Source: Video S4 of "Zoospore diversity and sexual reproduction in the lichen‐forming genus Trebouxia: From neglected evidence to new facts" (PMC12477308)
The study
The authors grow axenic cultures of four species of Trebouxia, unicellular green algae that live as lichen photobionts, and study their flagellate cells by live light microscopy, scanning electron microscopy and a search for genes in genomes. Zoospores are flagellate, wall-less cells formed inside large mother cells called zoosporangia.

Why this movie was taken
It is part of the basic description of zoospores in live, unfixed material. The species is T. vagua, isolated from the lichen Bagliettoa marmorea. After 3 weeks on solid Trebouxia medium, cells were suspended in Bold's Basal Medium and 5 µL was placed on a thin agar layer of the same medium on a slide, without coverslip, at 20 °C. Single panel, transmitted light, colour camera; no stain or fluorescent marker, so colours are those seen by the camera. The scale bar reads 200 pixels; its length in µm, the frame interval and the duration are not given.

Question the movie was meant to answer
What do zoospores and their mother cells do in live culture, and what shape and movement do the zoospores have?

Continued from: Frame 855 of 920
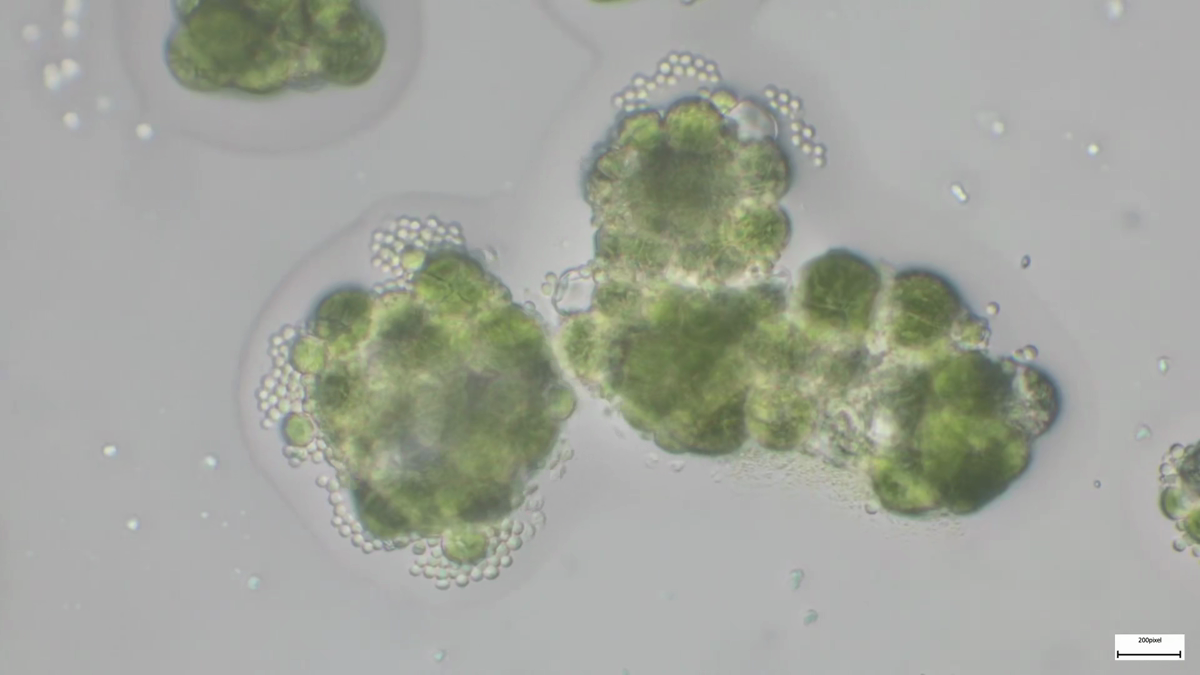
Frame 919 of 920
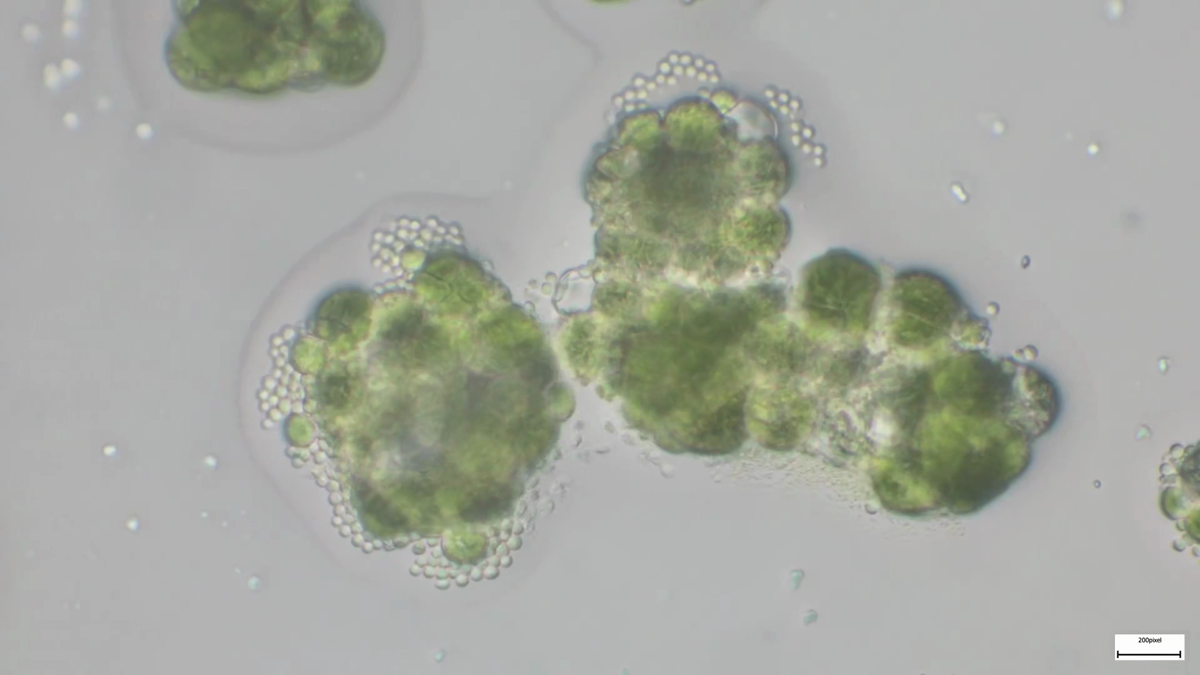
A second group of daughters emerges, on the outer flank this time. Irregular, changing bodies slide from beneath the granular margin below the small green cell, pass between the large dark cell and the lower chain, and by the end fill that space and spill out at the top of the chain. They shift and change shape from frame to frame, while the round daughters of the chain beside them do not move. They are therefore probably fresh zoospores from another hidden sporangium, still confined where they came out; zoospores arriving beneath the clump from the first batch are a less likely source.

On the gap side, swimmers return in a sudden wave. From about frame 869 a dozen or so appear from the narrow contact and the left clump's flank, each turning between a disc-like and a narrow outline, then disperse toward the central clump's underside. Some remain beyond the contact near the empty-looking wall. In the related species T. lynnae the zoospores are biflagellate and oval, about 3.5 by 5 µm [PMC9405249]; the alternating profiles here suggest a body that is round in one view and thinner in another. Flagella are not resolved.

The small green cell draws very slightly inward again.

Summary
*Trebouxia vagua* releases small, naked-looking zoospores from mother cells hidden in the clumps, and these swim close to the clumps beside older daughters that never move. The frame interval is unknown, so times are frame numbers. At frame 1, pale round daughters already fringed the clumps. The left clump's outer flank crept outward from the start, probably pushed by swelling within, with sudden slips near frames 55 and 473. The slips are local and swimmers elsewhere continue through the larger one, so it is not a recording cut. From about frame 79, new cells slid out on the gap-facing flank. They changed outline and place individually from the beginning, and by frames 131–167 one travelled three cell diameters alone. One crossed the gap by frame 221. Others reached the central clump's underside by frame 333, entered the contact between the clumps from about 445, and swam beyond it from about 570, reaching the upper clump (719–751) and the left clump's upper margin (829–855). Mid-gap emptied and refilled repeatedly (emptiest near 420, 680, 800 and 855). After about frame 715 the outer flank eased inward. From about frame 853 a second group of shape-changing daughters emerged there, below the small green cell.

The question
The movie answers much of it. Mother cells probably release a batch of daughters within tens of frames (79–183), and a second batch from frame 853. No sporangium visibly opens, so release is inferred from cells appearing at the clump's edge. The released cells swim: they leave singly, turn, hover, reverse and dart by nearly a cell diameter in two frames, in different directions at once, which flow cannot explain. They stay near the clumps and none is seen to cross the open medium. The method is designed to confine motile cells on agar without a coverslip [PMC12835649], so slow, surface-bound movement may partly reflect the mount. In shape they alternate between round or broadly oval, sometimes with one pointed end, and narrow, as a non-spherical body does when it turns. Flagella, true dimensions and speed in micrometres per second are not resolved. The round, packed outer daughters never swim; whether they are walled spores or settled zoospores remains open.

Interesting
1. Swimming and still daughters lie side by side around one clump throughout. Neighbouring mother cells may make zoospores or walled spores, or the still ones may be an older, settled batch. I am confident of the contrast, but not of its cause. Wall staining with calcofluor, plus tracking from release to settling, would separate these.

2. The zoospores spread along clump surfaces and through the narrow contact, and do not disperse into open medium. A thin film could trap them where liquid is deepest, or the clumps could attract them. I am confident of the pattern and unsure of the mechanism. Inert beads would report flow, and a deeper film would test confinement.

3. The outer flank crept outward, slipped, and eased inward before daughters emerged there. Swelling mucilage or daughters accumulating inside may build pressure that helps open the way for release. The order of events is clear, but a causal link is a guess. Osmotic shifts and mucilage staining, with timestamped recordings, would test it.

